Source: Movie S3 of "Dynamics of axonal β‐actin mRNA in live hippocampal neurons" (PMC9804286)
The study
The authors film single β-actin mRNA particles in living hippocampal neurons cultured from newborn MCP × MBS mice, to learn how this mRNA moves in axons and their subcompartments. Many cultures are grown in microfluidic devices whose narrow channels separate axons from cell bodies and dendrites.

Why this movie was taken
It is the bouton example in a comparison of boutons, filopodia and axon shaft. In these mice endogenous β-actin mRNA carries 24 MS2 stem loops that bind MCP-GFP, so each mRNA can carry up to 48 GFPs and appear as one particle. There is one GFP channel, filmed by inclined-sheet (HILO) microscopy with a 150× objective and shown as a single panel in inverted grey (signal dark). No drug treatment is mentioned. The clock runs from 00:00 to 01:26, apparently min:s; the caption gives 20 frames per second, which does not obviously match the clock and frame count. No scale bar is visible in the frames seen. The file was matched by its caption and appearance; the numbering is not printed in the frames.

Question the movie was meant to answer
How does a β-actin mRNA particle at an axonal bouton behave over time?

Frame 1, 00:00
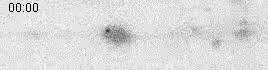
This is a stretch of hippocampal axon: a very thin shaft that widens into a bouton, the kind of swelling where presynaptic machinery gathers. The shaft is barely visible on either side, while the bouton stands out, probably because its larger volume holds more unbound MCP-GFP. Weaker patches farther along may be smaller varicosities or out-of-focus structures; this channel cannot say, nor can it show whether the bouton has a synaptic partner.

Within the bouton, one compact spot rises above the diffuse haze, as expected for a β-actin mRNA whose MS2 loops have collected many MCP-GFPs. It lies at the bouton's edge, close to where the shaft joins, rather than in its middle. It could be arriving, leaving or held there, and a single frame cannot distinguish these.

In other work, β-actin mRNA travels within RNA–protein complexes, moved by microtubule motors and paused by tethering, possibly to actin; local translation can then supply actin far from the soma. Boutons are actin-rich, so a retained mRNA could serve local remodelling. The movie tests whether this particle stays, explores the bouton or passes through. MCP-GFP reports the mRNA's position, not its translation.

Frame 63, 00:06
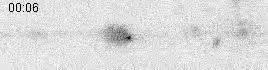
The β-actin mRNA is mobile inside the bouton rather than stably anchored. For the first two and a half seconds or so it stays near the end where it began, drifting from one side of that end to the other. It then crosses into the opposite half within about half a second, arriving just after 3 s. No distinct particle stands above the free MCP-GFP for most of the time from 4 to 5 s. From about 5.4 s the mRNA is visible again near the middle, moves out to one side margin, and by 6 s sits at the far end, near the other shaft opening.

The initial stay could be a weak, short-lived contact, but its drifting position and quick departure argue against firm tethering. During the gap the mRNA probably moved out of focus or too fast to form a sharp spot, so I am assuming, not proving, that the later spot is the same one.

Free diffusion of the mRNA–protein complex within this roomy compartment could explain the path; a short motor-driven run could too, and these few positions cannot separate them. The mRNA has reached the far end, but nothing yet shows it entering the shaft.

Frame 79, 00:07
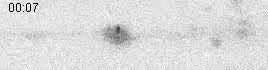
The β-actin mRNA does not leave through the far shaft opening; it turns back into the bouton. It lingers near that end for most of the interval, fading briefly and then sharpening again close by, probably after a small excursion in depth or a burst of faster movement. In the last few tenths of a second it moves inward to the middle of the bouton and on to the side margin, where its slightly elongated spot may reflect movement during the exposure.

This reversal and sideways turn weaken the idea that the earlier crossing was part of a sustained motor-driven run along the axon, since axonal microtubules mostly follow the shaft. Diffusion of the mRNA–protein complex through the bouton's cytoplasm, with brief holds at its edge, fits better, although short motor-driven steps remain possible. The narrow shaft opening may make escape unlikely on any one visit, so geometry alone could retain the mRNA without a firm tether.

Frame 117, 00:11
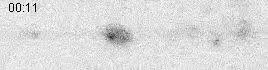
The β-actin mRNA keeps roaming the bouton without escaping. It first drifts a short way along the side margin, then moves through the interior from about 8.6 to 9.8 s, sharp in some moments and lost in the free MCP-GFP in others, probably because it is moving fast or lies out of focus. Just after 10 s it is at one end, beside a shaft opening. Instead of entering the shaft, it turns back through the middle and about a second later lies in the opposite half, short of that end. The small gaps make a single mRNA likely here.

Motors could cover this distance in that time, but so could diffusion. Judged against the width of the nearly diffraction-limited spot, the bouton is probably 1.5–2.5 µm long, and a rate of about 0.1–0.2 µm² per second would suffice. In fibroblasts, β-actin mRNA tagged in the same way diffuses at about 0.1–0.4 µm² per second (PMC4764586). The repeated reversals therefore say more than the speed, and they favour diffusion. The mRNA has come close to both openings without visible exit, strengthening the case for confinement by shape.

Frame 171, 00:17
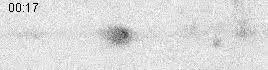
The β-actin mRNA keeps sampling the bouton in all directions and still shows no exit. Within about a second it leaves its place in the half it had just reached for one side margin. It is then hard to pick out for about two seconds, and at 15 s a sharp spot appears on the opposite side margin, back in that same half. After another gap, a softer concentration of signal lies in the other half at 17 s. No particle appears in the shaft during the gaps, so an mRNA hidden inside the bouton is likelier than departure and return, though a second mRNA remains possible.

These crosswise moves again fit confined diffusion better than transport along the axon. The sharpest sightings fall at the margin, which could mean brief binding to cortical actin. However, the bouton is probably thinner there, with less free MCP-GFP to hide the mRNA, so edge sightings alone are weak evidence for tethering.

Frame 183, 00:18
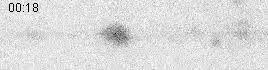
The β-actin mRNA slows briefly on one side of the bouton, then is lost in the free MCP-GFP again. From the soft concentration seen at 17 s, it moves to the nearby side margin and along it toward the middle of the bouton. For roughly half a second it makes only small steps there, sharpening into a compact spot slightly inside the margin before shifting back outward. By 18 s no particle stands clear; the darkest speck is no stronger than noise.

The sharpest sighting comes slightly inside the edge, against substantial haze, so a thin margin alone does not explain when the mRNA becomes visible. It was probably in focus and moving little during that exposure. A short-lived contact with actin or another structure could do this, but so could a chance slow stretch of diffusion. Any hold was well under a second, and the shaft shows no departing particle, so confinement without lasting tethering still fits.

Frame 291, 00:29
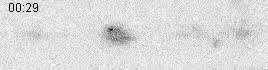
The β-actin mRNA ranges over the whole bouton between short stops, and is still inside after almost half a minute. It reappears at 18.6 s at the end where the movie began, is lost within a second, and can be followed again from about 21 s. It then wanders between the middle and one side margin, reaches the far end at about 23 s, turns back through the middle and works along the side margin to the first end by 25 s. There it stays for about two seconds beside the shaft opening, shifting from side to side rather than standing still. It next passes through the middle into the other half at about 28 s, and by 29 s it is back at the side margin of the first half.

The near-continuous path supports a single mRNA in this stretch, and its clear sightings in the interior weaken the case for steady binding to cortical actin. The two-second stay at one end could reflect weak contacts near the opening, but a diffusing particle in a compartment of this shape would sometimes linger like this by chance. It comes near both openings without visibly entering either shaft, so diffusion confined by the bouton's shape remains the simplest reading.

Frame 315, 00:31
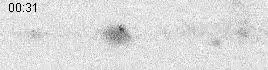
The β-actin mRNA travels along one side of the bouton from one half into the other, then lingers near the margin. It barely moves at first, then turns a little inward and grows fainter, passes just inside the edge, and by about 30 s is a compact spot in the other half. For the remaining second or so it makes only small steps there. It has now moved between the halves several times in a few seconds, so neither half holds it.

The spot can be followed through most of this move, which supports a single mRNA here. Its net direction is roughly along the axon, so a short motor-driven run is possible, but the inward detour and uneven pace fit diffusion at least as well. The closing pause could be transient binding to actin or another structure near the margin, or simply a slow stretch of diffusion. The final spot is irregular, perhaps from movement or noise, and does not establish a second mRNA. No exit is visible.

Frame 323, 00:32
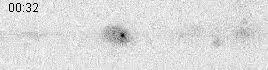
The β-actin mRNA lets go of the side margin, so the pause I thought might be binding to actin there lasted only a second or so. It moves crosswise to the bouton's midline within a few tenths of a second, coming close to the shaft opening at that end. Rather than entering the shaft, it takes small steps back inward. It fades for about a tenth of a second, then reappears sharply almost where it was lost.

A gap that short, with so little net displacement, is most simply explained by a small excursion in depth or a fast jitter that blurred the spot. It also makes it likely that the same mRNA is seen before and after. The final strong, compact spot suggests that the mRNA is in focus and nearly still during that exposure, not that it has gained MCP-GFP or that a second mRNA has joined it. Slow diffusion or a fleeting contact inside the bouton could both do this, and confinement without lasting tethering still fits.

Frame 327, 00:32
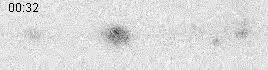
The β-actin mRNA does not stay where it looked almost still: within about a tenth of a second its compact spot is gone, leaving only the haze of free MCP-GFP. Another tenth of a second or two later, an elongated concentration stands above the haze nearer one side margin, around the middle of the bouton's length. It is probably the same mRNA smeared by movement during the exposure.

It has moved back from the shaft opening by about a quarter of the bouton. Diffusion at the rate I estimated earlier could cover that distance. The abrupt loss suggests that the preceding stillness was a momentary slow stretch or a very brief contact, not a tether. An excursion in depth could also hide the mRNA. No compact particle appears in the adjoining shaft, so retention within the bouton remains likelier than exit.

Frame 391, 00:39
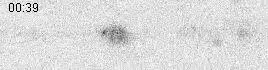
The β-actin mRNA ranges through the bouton and then settles near the tapering neck where the shaft begins. At 33 s a compact spot lies at the same side margin as the elongated signal seen just before, which supports that identification. The mRNA is lost at 34 s, appears at 35 to 36 s near the opposite side of the half with the first shaft opening, and is lost again for over a second. From about 37.5 s a sharp spot stands at the shoulder of that end, and over the next second and a half it creeps outward to the tip, slightly beyond most of the free MCP-GFP.

This is its closest approach to leaving so far, but no spot has advanced along the shaft. It stays visible throughout this last stretch, so it did not wander away and return. Its steps here are much smaller than those inside the bouton. The narrowing neck may slow the mRNA–protein complex by crowding, or it may be touching actin or microtubules there. The crosswise moves beforehand still suggest that diffusion, rather than a directed run, brought it here.

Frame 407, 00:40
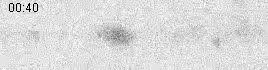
The β-actin mRNA comes to a near standstill in the bouton's neck instead of passing into the shaft. It steps slightly outward and across to the midline, so that it stands at the tip of the taper, and then holds that place for the rest of the interval. It is weaker than before but recognisable, and it shifts by no more than a small fraction of the spot's width, about what localisation error alone would give. In the last moment it fades to a trace barely above the free MCP-GFP.

Counting the preceding sightings, the mRNA has now been at this end for more than three seconds, the last part of it hardly moving. Inside the bouton it usually shifts by about a spot's width in two tenths of a second, so ordinary diffusion slowed only by a narrow passage is a poor explanation; it should still slide along the neck. Binding to actin, microtubules or another structure fits better, and being wedged in the constriction is the main alternative. A motor run looks unlikely, as there is no sustained advance.

The final fading could be a shift in depth, so its fate is open. The weak patch farther along the shaft was already present, so it is not evidence of exit.

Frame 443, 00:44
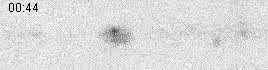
The β-actin mRNA does not escape through the neck: it is held at the tip for more than another second, then lets go and returns to the bouton's interior. The weak spot stays in the same place at the tip until about 42 s, which makes nearly three seconds without measurable movement. It then steps inward to one side of the taper, stays around there for about a second as a sharper spot, and within half a second moves to the middle of the bouton's length, off the midline toward the same side. There it remains as a softer concentration at 44 s.

The earlier fading was therefore probably defocus, not departure. The whole visit to this end lasts about six seconds, its longest yet, and the still period within it is the best evidence so far for a real, reversible attachment. A freely diffusing mRNA would be unlikely to stand so still for so long, whereas its earlier pauses of a second or so could be chance. What holds it is not shown; actin, microtubules and the tight neck itself are candidates. Its retreat fits renewed diffusion; a short inward motor step cannot be excluded. The softer final spot may reflect depth or motion.

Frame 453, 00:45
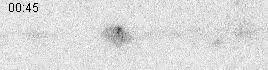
The β-actin mRNA is again moving freely within the bouton, so its long stay near the neck did not leave it lastingly anchored. Within about a tenth of a second the soft concentration is lost from the side margin, and a small spot appears across the midline. That spot barely exceeds the haze of free MCP-GFP, so I treat it as a possible sighting. About three tenths of a second later the mRNA is clearer back on the first side, but farther along toward one end. It then moves back along that margin and makes only small steps near the middle of the bouton's length.

The turns in both directions fit diffusion better than a motor-driven run, and even the fast crossing, about a quarter of the bouton's length, is compatible with the rate I estimated earlier. The final slowing, over roughly three tenths of a second, could be a weak contact near the margin or chance. No particle enters the shaft.

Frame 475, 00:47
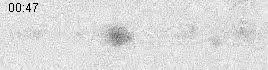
The β-actin mRNA leaves the middle of the side margin where it had slowed, so that pause was again brief. Within about three tenths of a second it shifts toward one end of the bouton, slightly inside the margin. It is still near there, a little farther out at the shoulder, some three tenths of a second later. It then disappears into the free MCP-GFP and no convincing particle returns for over a second; the faint specks in the haze change from moment to moment and are no stronger than noise.

The mRNA probably moved out of the focal plane or began moving fast enough to blur. Bleaching of its many GFPs, or disassembly, is unlikely to be so abrupt, although only a later sighting can rule this out. No particle appears in the adjoining shaft, but a fast or out-of-focus exit would be hard to see. After such gaps earlier a spot has reappeared inside, so continued confinement remains likelier.

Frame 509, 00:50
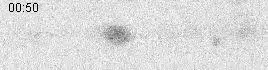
The β-actin mRNA is still inside the bouton: a soft concentration appears at one shoulder at 48 s, which argues against my alternatives of bleaching or disassembly. It is lost about half a second later. At 49 s it is a sharper spot just inside the side margin, near the middle of the bouton's length, and roughly half a second after that a narrow, slanted spot lies farther toward the other end and closer to the midline. By 50 s only the haze of free MCP-GFP remains.

The mRNA has probably crossed much of the bouton in about two seconds, well within reach of the diffusion rate I estimated. The slanted spot may be smeared by movement during the exposure, though noise could also shape it. Its net direction is partly along the axon, so a short motor step is possible, but the gaps hide the path. The compact patch farther along the shaft was already there, so it does not indicate escape.

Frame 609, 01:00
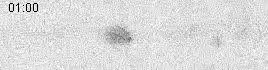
The β-actin mRNA has now stayed in the bouton for a full minute and still ranges through it between short stops. It is mostly hidden in the free MCP-GFP until about 52.5 s, when it shows in the half away from where it began and moves from one side to the other. After a touch at the side margin at 54 s and a brief turn into the interior at 55 s, it works along that margin and reaches the shoulder of the far end by about 57.5 s, where it stays for about a second. It is back near the centre at 59 s, is lost briefly, and from just after 60 s sits at the mouth of the far shaft opening.

Going from shoulder to centre and back within about two seconds argues against a lasting tether at that end. The slow passage along the margin could be a contact that slides, or chance. At its usual rate the mRNA samples most of the bouton within a few seconds, so it has met the openings many times. Staying a minute therefore suggests that each visit rarely leads to escape, through the narrow neck, crowding or contacts such as the earlier hold in the first neck. No particle advances along the shaft.

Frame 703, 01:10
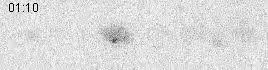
The β-actin mRNA dwells at the mouth of the far shaft opening and then wanders back through the bouton, still without escaping. It stays almost in place there until about 61.6 s, a stop of somewhat more than a second in all, and then fades. From about 63 to 64.4 s it is again near that end, a little inside it and toward one side. At 65 s a strong spot lies at the side margin nearer the middle, and it then passes through the centre and returns toward the same end by 67 s, nearer the midline. It drifts to the opposite side margin by 68 to 69 s, and by 70 s a strong, compact spot sits back at the first one.

That last crossing runs across the axon, so it again favours diffusion over transport along the shaft. Repeated returns to this end could reflect weak, reversible contacts near the opening. The stops here are much shorter than the hold in the other neck, and chance lingering against the wall could produce them. The faint patches along the shaft stay diffuse or in place, so they give no sign of exit.

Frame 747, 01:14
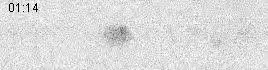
The β-actin mRNA leaves the side margin where it stood out so strongly, so that position was not a lasting anchor either. Within about a second a compact spot lies inside the bouton, toward one end. For most of the next two seconds nothing stands clear of the free MCP-GFP. At about 73 s a spot appears at the shoulder of the opposite end and stays near there for most of a second. It is lost again, and by the last moment a soft concentration lies back in the first half, against the side margin opposite the one it left.

If these are all one mRNA, it has visited both halves and both sides in about four seconds. This return path again suits confined diffusion better than sustained motor transport, although short motor steps could hide in the gaps. The pause at the shoulder is short enough to be chance. The final sighting is tentative, perhaps softened by motion, depth or gradual bleaching. No particle advances along the shaft.

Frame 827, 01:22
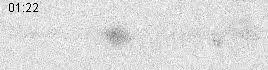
The β-actin mRNA is still moving about inside the bouton, though it is dimmer and easier to lose. It leaves the side margin and passes through the centre to the opposite side by about 76 s. From 77 to 78 s a compact spot lies near the bouton's centre, drifting slowly toward the end where the mRNA began. After about a second hidden in the free MCP-GFP it reappears at 79 s in the half with the far shaft opening. It stays around that end until nearly 82 s with gaps, shifting between the shoulder and the interior, and is then lost again.

The inward and crosswise shifts fit the confined diffusion inferred earlier. The stay of about two seconds at the far end resembles earlier ones there and may be weak contact or chance, since the mRNA keeps moving. The free MCP-GFP in the bouton has bleached to little more than half its starting level, and the mRNA's own GFPs have probably bleached too, so faint moments can be missed. The small patch farther along the shaft was already there and stays put, so it is not evidence of escape.

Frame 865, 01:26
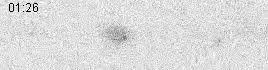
The β-actin mRNA is still in the bouton as the movie ends: after being mostly hidden in the free MCP-GFP, a compact spot stands at the shoulder of the far end, just inside the margin and near the shaft opening. Before that, a soft concentration lies by the nearby side margin at 84 s and a small spot toward the opposite margin at about 85 s. Both are faint, in keeping with the bleaching of MCP-GFP.

The final sighting weakens the alternatives of a quick exit or complete bleaching, although an unseen departure and the arrival of another mRNA cannot be excluded. The patch farther along the shaft stays in place.

Over 86 s, repeated reversals, crosswise moves and visits to both ends best fit diffusion confined by the bouton's narrow openings. One clear interruption stands out, the hold of nearly three seconds in the first neck, which looks like a reversible attachment. Whether this retention supports local actin synthesis is not shown, since MCP-GFP does not report translation.

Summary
The axon widens into a bouton whose haze is probably free MCP-GFP; a β-actin mRNA stands out as a compact spot in about two thirds of the frames. At 0 s the mRNA sits near one shaft opening, crosses at about 3 s and is near the other by 6 s. It turns back at 7 s, then roams both halves and side margins, at about 0.1–0.2 µm² per second if the spot is near the diffraction limit. It often vanishes into the haze (for example at 18 and 50 s) and reappears inside, probably after defocus or fast movement. From about 37 to 43 s it is at the first neck, and from 39 to 42 s it stands still at the tip before returning to the interior by 44 s. Similar wandering, with stops of one to two seconds at the far end (about 60 and 80 s), continues to 82 s. Sightings grow rarer as the signal bleaches to about half, but a spot is present at 86 s. Successive steps keep no direction, and the area explored stops growing after a few seconds, as expected for confined diffusion. Short motor steps remain possible. Two spots are almost never seen at once, which supports one mRNA, though the gaps mean this is not proved.

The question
The movie answers this largely for one bouton. The β-actin mRNA explores the compartment repeatedly without visibly leaving. It is at one end at 0 s, at the opposite end at 6 s, in the first neck at 39 s, and near the far end again at 86 s. The spot followed from 21 to 31 s shows one mRNA moving between both ends, while the turn at 7 s and the return from the neck by 44 s show reversal near openings. Frames such as 18 and 50 s, with no clear particle, limit tracking. Times follow the printed clock, which advances one second per ten frames; if the stated 20 frames per second applies instead, all durations halve and the rate doubles. The movie does not establish the mechanism of retention, the mRNA's translation, or how typical this bouton is.

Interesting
1. The mRNA stops in the neck for nearly three seconds, then retreats (39–42 s). Its position varies no more than localisation error, whereas inside the bouton it shifts by about a spot's width in 0.2 s, so a reversible attachment or wedging is likelier than crowding alone. I am fairly sure of the stop, less of its cause. Tracking with labelled actin and microtubules, then acutely perturbing each, would test this.

2. The mRNA stays inside for 86 s although it samples most of the bouton within a few seconds. Shape alone might retain it, or weak binding might help; its other pauses of one to two seconds are what confined diffusion would give by chance. Shape is not the only possible confinement: in this study's axon-shaft movie (Movie S2), an mRNA also stays local, with pauses of up to about twenty seconds. I am fairly sure of retention, with identity assumed across gaps. Full-rate three-dimensional tracking, compared with an inert particle of similar size, would separate these.

3. A small patch beside the line of the shaft stays in place throughout. It is about twice as wide as the mRNA spot and fades to about half, as the bouton does. It is therefore more likely a small varicosity or protrusion holding free MCP-GFP than one anchored mRNA. My confidence is moderate. Single-molecule FISH against β-actin, with a membrane marker, would settle it.

